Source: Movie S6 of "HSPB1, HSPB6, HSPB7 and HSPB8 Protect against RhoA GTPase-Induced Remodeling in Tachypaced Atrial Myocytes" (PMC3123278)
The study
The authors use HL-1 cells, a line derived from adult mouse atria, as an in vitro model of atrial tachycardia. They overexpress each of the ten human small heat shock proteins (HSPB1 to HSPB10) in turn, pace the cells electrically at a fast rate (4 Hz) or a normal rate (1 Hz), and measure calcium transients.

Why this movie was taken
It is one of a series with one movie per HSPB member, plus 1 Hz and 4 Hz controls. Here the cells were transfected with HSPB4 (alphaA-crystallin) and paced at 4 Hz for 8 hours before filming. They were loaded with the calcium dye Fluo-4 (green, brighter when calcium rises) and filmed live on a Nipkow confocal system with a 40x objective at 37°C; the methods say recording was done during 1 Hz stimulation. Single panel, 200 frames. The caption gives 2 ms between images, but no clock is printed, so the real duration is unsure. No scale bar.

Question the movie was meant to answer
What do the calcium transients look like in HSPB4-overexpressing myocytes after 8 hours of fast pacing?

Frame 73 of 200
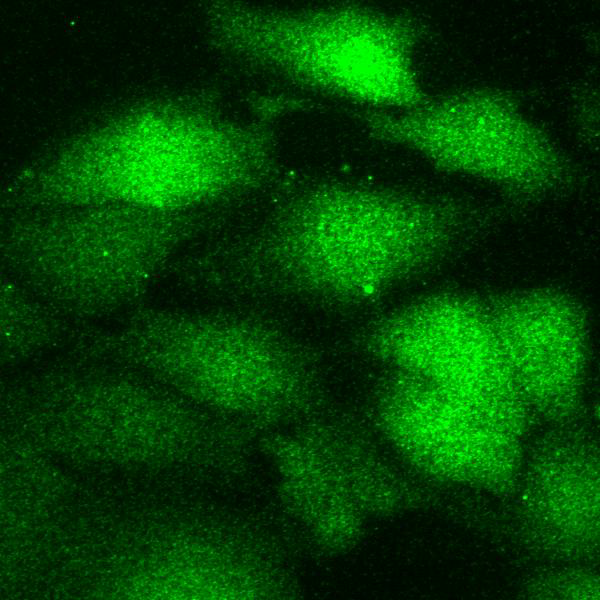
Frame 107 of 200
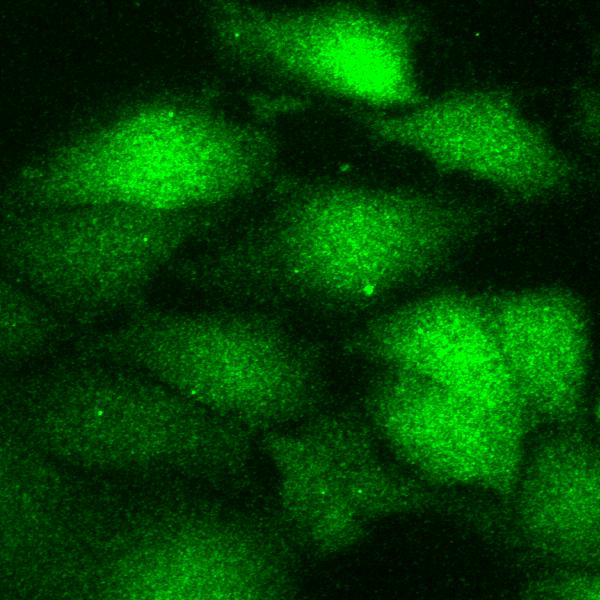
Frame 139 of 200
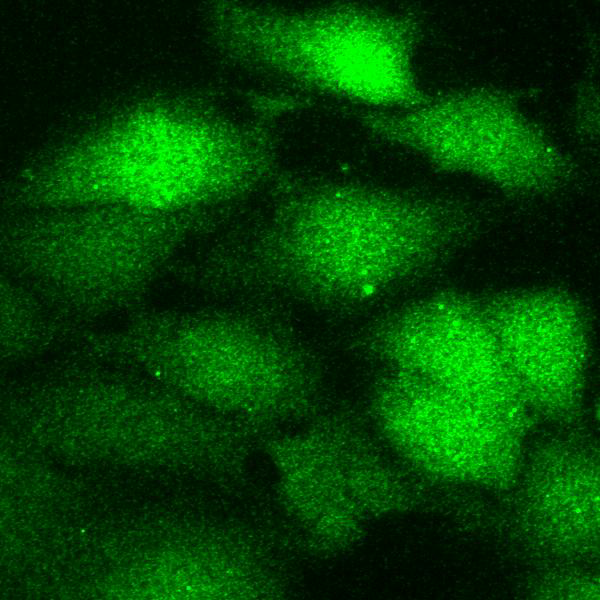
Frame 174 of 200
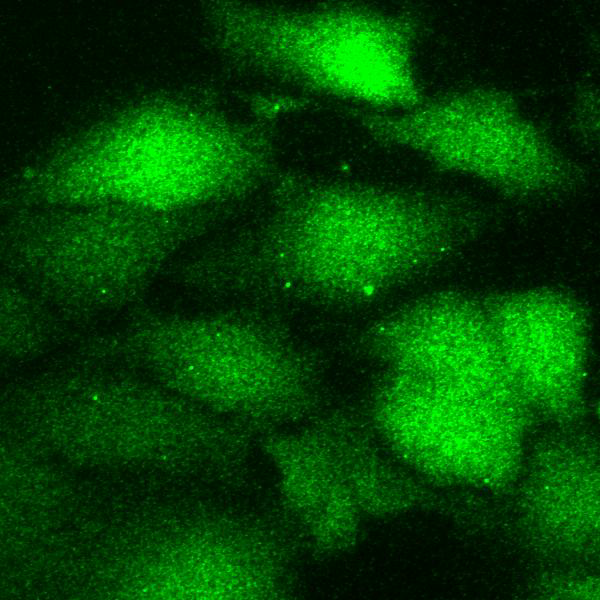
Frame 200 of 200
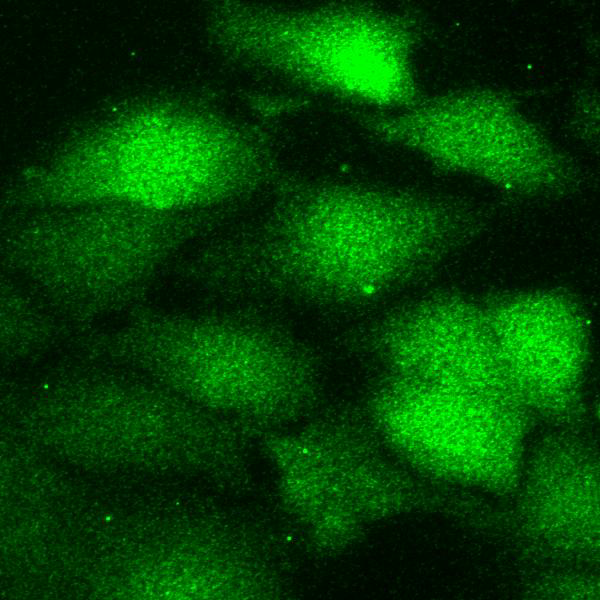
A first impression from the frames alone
A slow Fluo-4 front appears to travel along the upper-left cell toward its partners before the lower cell rises. The notes describe the upper-left cell as rising and falling as a whole. The close-ups and kymograph suggest the bright zone also moves. It is broad near frames 73-86, concentrates at the inner end by about frames 114-126 while the outer end is already fading, and is followed by brightening of the lower cell from about frame 140-150. If this is calcium, it resembles a slow intercellular wave (IP3 or calcium passing through gap junctions, with regenerative release) rather than an action-potential transient. That link is inference: independent release, or a thickness change moving through touching cells, would look similar.

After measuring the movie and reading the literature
Slow calcium spread inside cells, relay not shown
In one heart-derived cell a slow calcium-dye brightening spreads from one edge to the other over about half a second to a second, but the touching cells brighten later and all at once, so the movie gives no sign that the signal was passed on.

What cannot be tested comes first: no blocker, volume dye or nuclear marker was used, so whether the signal is calcium alone, and how it spreads, stays open. The relay claim could be tested by timing and did not pass.

Clock: paced transients in Movies S1 and S2 recur every 30 frames and the flicker frequency is shared by all four movies tested. With the stated 1 Hz recording, a frame lasts about 33 ms and the movie about 6.7 s. The caption's 2 ms conflicts with that.

Seen: in the one upper-left cell, one event, half-rise moves from about frame 42 at the outer/top edge to 59 at the inner end. The slope, 18 frames per 100 pixels, exceeds every one of 200 synchronous simulations (maximum 3.8) and 200 simulations in which neighbours' light spills over (maximum 3.6). A second cell at the bottom left, oscillating alone, shows a gradient of similar size in three of three events. Drift is negligible.

Against a clean front: the rise runs mainly down the cell and the decay mainly across it; inner traces fit smoothed copies of the outer trace better than shifted ones; spill-over produces about a third of the peak delay. Against my first explanation, slow filling of a nucleus-containing region: the tip beyond it is as late, the strongest part of the bottom-left cell leads rather than lags, and paced control movies are mixed, with the core later in three of three regions in S1 but two of five in S2. I therefore hold filling and a slow intracellular wave as equally likely.

The hand-off to the lower cell (one pair) is not supported. That cell rises from frame 1, is flat while its neighbour peaks, then rises again near frame 150 everywhere, together with the upper-right cell (149), without a clear gradient from the contact. One flicker correction leaves a horizontal slope of about two standard errors. A small, quickly equilibrating flux is not excluded.

None of five other movies shows a slow event followed by a neighbour; three show slow single-cell changes, two of them only as decays.

The paper analyses whole-cell amplitude only; every figure with calcium traces was opened. The nearest paper opened reports spontaneous waves confined to single pulmonary vein cells with mismatched neighbours. What remains new is a slower version in two HL-1 cells, which is minor.

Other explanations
1. Slow intracellular calcium wave by regenerative release (about 0.35). For: graded delay, late tip, repeatable direction in 3 of 3 bottom-left events. With an ASSUMED 0.2-0.3 um/px the UL half-rise speed is about 30-50 um/s. Against: broadening rather than pure delay, direction change, no sharp front.

2. Slow filling of a thick/nuclear region (about 0.35): see above.

3. Slow intercellular wave through gap junctions (about 0.07). For: the lower cell's second rise follows UL's peak and the cells touch. Against: it is simultaneous with UR, lacks a contact gradient, and the lower cell was rising from frame 1 and flat during UL's peak. A small flux equilibrating within the cell is not excluded.

4. Thickness, focus or shape change (about 0.1). Against: cluster drift <=0.15 px, outlines unchanged, reference cells flat to 1-2%. No volume dye, so untested.

5. Spill-over from neighbours: real contributor to late peaks, insufficient alone.

6. Flicker, saturation or display (<0.02): two corrections agree.

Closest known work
NEAREST: PMC3930634 (opened), mouse pulmonary vein sleeve cells: spontaneous waves that mostly stay within one cell (70 um/s, about 0.39 s), neighbours behaving differently and disturbing pacing; intercellular only after calcium removal and re-addition. Left as new here: only that a slower, seconds-long, graded version occurs in 2 cells of a tachypaced HL-1 culture.

PMC7771078 (opened): embryonic rat cardiomyocytes, slow (4-9 um/s) spread after laser killing of a cell, sequential through 3-4 touching cells in about 2 s, attributed to gap junctions. Same: Fluo-4, slow, touching clusters. Differs: injury-triggered and sequential, not seen here.

PMC6373492 (opened): nuclear transient lags and decays slower in Fluo-4-loaded rat ventricular myocytes. Differs: paced, sub-second, and the nucleus is only guessed here.

PMC3938655, PMC3429053, PMC8063103 (abstract openings only): HL-1 connexins; modelled atrial calcium spread.

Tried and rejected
Flicker as source (two corrections). Drift/shape. Spill-over as sole cause. Pure-delay front. Gradient in the lower cell from the contact. Locking of slow events to 1 Hz (only 1-2% modulation). Nuclear lag as a general rule (core later in 3 of 3 S1 regions, 2 of 5 S2 regions; inconclusive). Neighbour recruitment in other movies (none seen; 30-frame averaging would blur short delays; the first S12 crop cut its active cell, rechecked in a check with a 12-frame window that does not fully remove pacing).

